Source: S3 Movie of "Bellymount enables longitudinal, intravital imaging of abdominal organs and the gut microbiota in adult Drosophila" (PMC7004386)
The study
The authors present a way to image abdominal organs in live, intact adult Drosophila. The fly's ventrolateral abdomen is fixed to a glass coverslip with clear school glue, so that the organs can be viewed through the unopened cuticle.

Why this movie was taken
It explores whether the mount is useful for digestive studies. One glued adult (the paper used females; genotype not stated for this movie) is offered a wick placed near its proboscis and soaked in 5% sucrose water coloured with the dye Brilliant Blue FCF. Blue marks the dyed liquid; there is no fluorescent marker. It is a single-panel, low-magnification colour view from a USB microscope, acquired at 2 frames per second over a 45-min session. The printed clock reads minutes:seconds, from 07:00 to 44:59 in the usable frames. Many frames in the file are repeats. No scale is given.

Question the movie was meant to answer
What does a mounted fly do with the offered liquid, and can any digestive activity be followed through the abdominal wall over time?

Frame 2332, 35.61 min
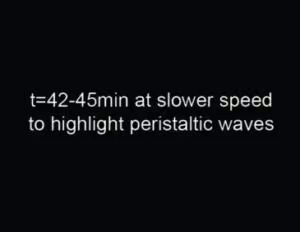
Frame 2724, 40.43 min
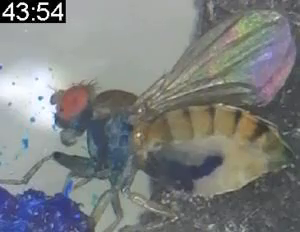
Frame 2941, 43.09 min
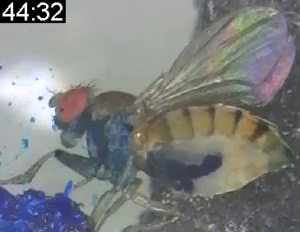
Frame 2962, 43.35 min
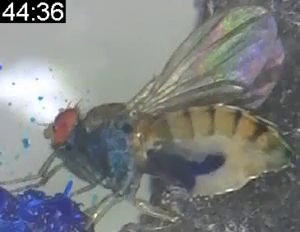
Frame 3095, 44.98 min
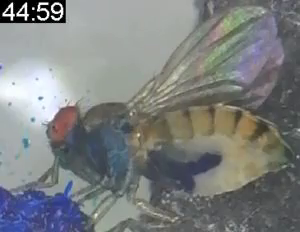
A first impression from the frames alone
The rear arm notches and refills repeatedly in place, perhaps at a slow rhythm. Seen in the slowed replay: the middle of the arm is narrow near 43:41 to 43:58, broad 44:00 to 44:13, narrow at times 44:15 to 44:22 and 44:27 to 44:32, notched 44:42 to 44:50, then smooth. Much of this happens with head and thorax still. Known: circular gut muscle contracts spontaneously. Inference: standing, mixing contractions rather than the travelling peristalsis named by the authors, possibly recurring roughly every 10 to 15 s. Too few cycles are seen to claim a rhythm.

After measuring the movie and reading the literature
Gut squeezes shift forward; not pinched in place
In one living glued fly, the middle of a dye-filled stretch of gut squeezes in brief steps that usually start toward its rear end and reach the next part forward about a second later, most often a few seconds apart, rather than pinching on the spot in a slow rhythm.

Three limits come first. The delay described below was not reproduced in width after the fly shifted posture at 44:33 (21 frames; lower edge yes, upper edge no). The decoded frames are about one second apart, so aliasing cannot be excluded. And this is one fly, 97 s, without a muscle marker.

The first reader saw the rear arm of the blue V notch and refill while the fly sat still, and proposed standing contractions every 10-15 s. The notching is real. The mid-arm loses 1.5-3 px of about 12 px in 16 pinches, while the abdomen moves at most 0.15 px. A pause near 43:58-44:09 is flat on the same measure, and pinching does not follow head, leg or thorax movement.

The pinch is not simply in place. Counting from the middle of the arm, the position 8 px nearer the rear tip narrowed one frame earlier in 15 of 16 pinches and together in one. Counting the other way, 13 of 17 were followed at the middle, two were simultaneous and two never arrived. The correlation is 0.81 with the delay and 0.19 without, in all three thirds of the record. Synthetic standing pinches gave no delay. But the delay is confined to this stretch: the tip zone and the front zone each move as a unit, and the tip leads in only 6 of 17. A short travelling wave and two zones firing in order both fit. Local mixing beside it is not excluded.

The slow rhythm is not supported. Intervals are mostly 3-8 s at s=20 (median 4.2 s); 10-15 s intervals number 0 of 15, 1 of 15 and 1 of 16 at three positions, with no spectral peak there.

The paper already names rapid peristaltic contractions in this movie, and Fig 1C is one still from it. Contraction counts exist for larval and dissected adult fly guts. What is added here is only a measured interval, a delay and its direction in the picture.

Direction along the gut is unknown. The dye filled the arm from the tip over about four minutes. If the arm is the far end of R2, as S7 Fig hints from other animals, squeezes and filling would both run backwards; if the tube surfaces at the tip, both are ordinary. The hidden path and overlapping crop prevent a choice. The full-rate recording, with the loop traced afterwards in the same fly, would decide.

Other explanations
1) Standing or mixing contraction: fails at s=20/28 (zero-lag r 0.19; 1 of 16 simultaneous), but would fit the zero-lag movement within the tip zone, within the front zone, and the width data after 44:37. About 8% for the whole; local mixing alongside the moving squeeze is not excluded. 2) Slow 10-15 s rhythm: intervals of that length 0 of 15, 1 of 15 and 1 of 16 at three positions; no spectral peak. About 3%. 3) Two zones contracting in order, without a continuous wave: about 25%. 4) Stroboscopic reversal: about 12%. Many intervals are 3.2 s, exactly three decoded frames; a true period near 1.6 s would look like 3.1 s with the order reversed, and 0.8 s would look like 3.4 s. Against: of the three most isolated pinches 2 lead from the tip side and 1 is simultaneous, and the pause is flat. 5) Crop or another organ pressing on the loop: about 10%; the crop lies alongside and beats about 19-22 per min in saline, near the within-burst pace; the ordered delay argues against one push. 6) Body movement: <3% before 44:33, uncontrolled after it. 7) Compression or repeated frames: <2%; the clock advances and pinches are visible by eye.

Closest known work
Nearest: PMC7004386 (source, opened by passages): same movie and already calls these peristaltic contractions; what is left is only the measured interval, the one-frame delay and its picture direction in one fly. PMC2933646 (opened, passages): larval midgut junction, 10.7 +/- 3.1 contractions/min in w1118; comparable to 16 in 97 s here, but larval. PMC5735100 (opened, passages): contractions per minute counted by eye in dissected adult guts; no propagation in the passages read. PMC6138423 (opened, passages): describes fly peristalsis as a wave of circular-fibre contraction, and distinct longitudinal spasms after bacteria. PMC5363830 (opened, passages): adult crop pumps about 19-22/min; rival source. PMC11708215 (opened for motility terms; nothing relevant found). Ten title-and-abstract searches, two of them on reverse peristalsis, returned no measured wave direction in the adult fly midgut; that is weak evidence of absence.

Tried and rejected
Standing model at s=20/28; 10-15 s rhythm; body-movement drive; my own earlier statement that no interval falls in 10-15 s (true only at s=20) and that pauses of 10-17 s separate bursts (only one pause is clean at every position); a precise wave speed; a wave along the whole arm (delay is seen only around s=20-28); first static-edge control (wrong edges); attempt to reopen S3 for more frames; gut direction from dye arrival; dark pulses at the bend near 22, 24, 30 and 32 min, left unclaimed because front structures change near some of them.

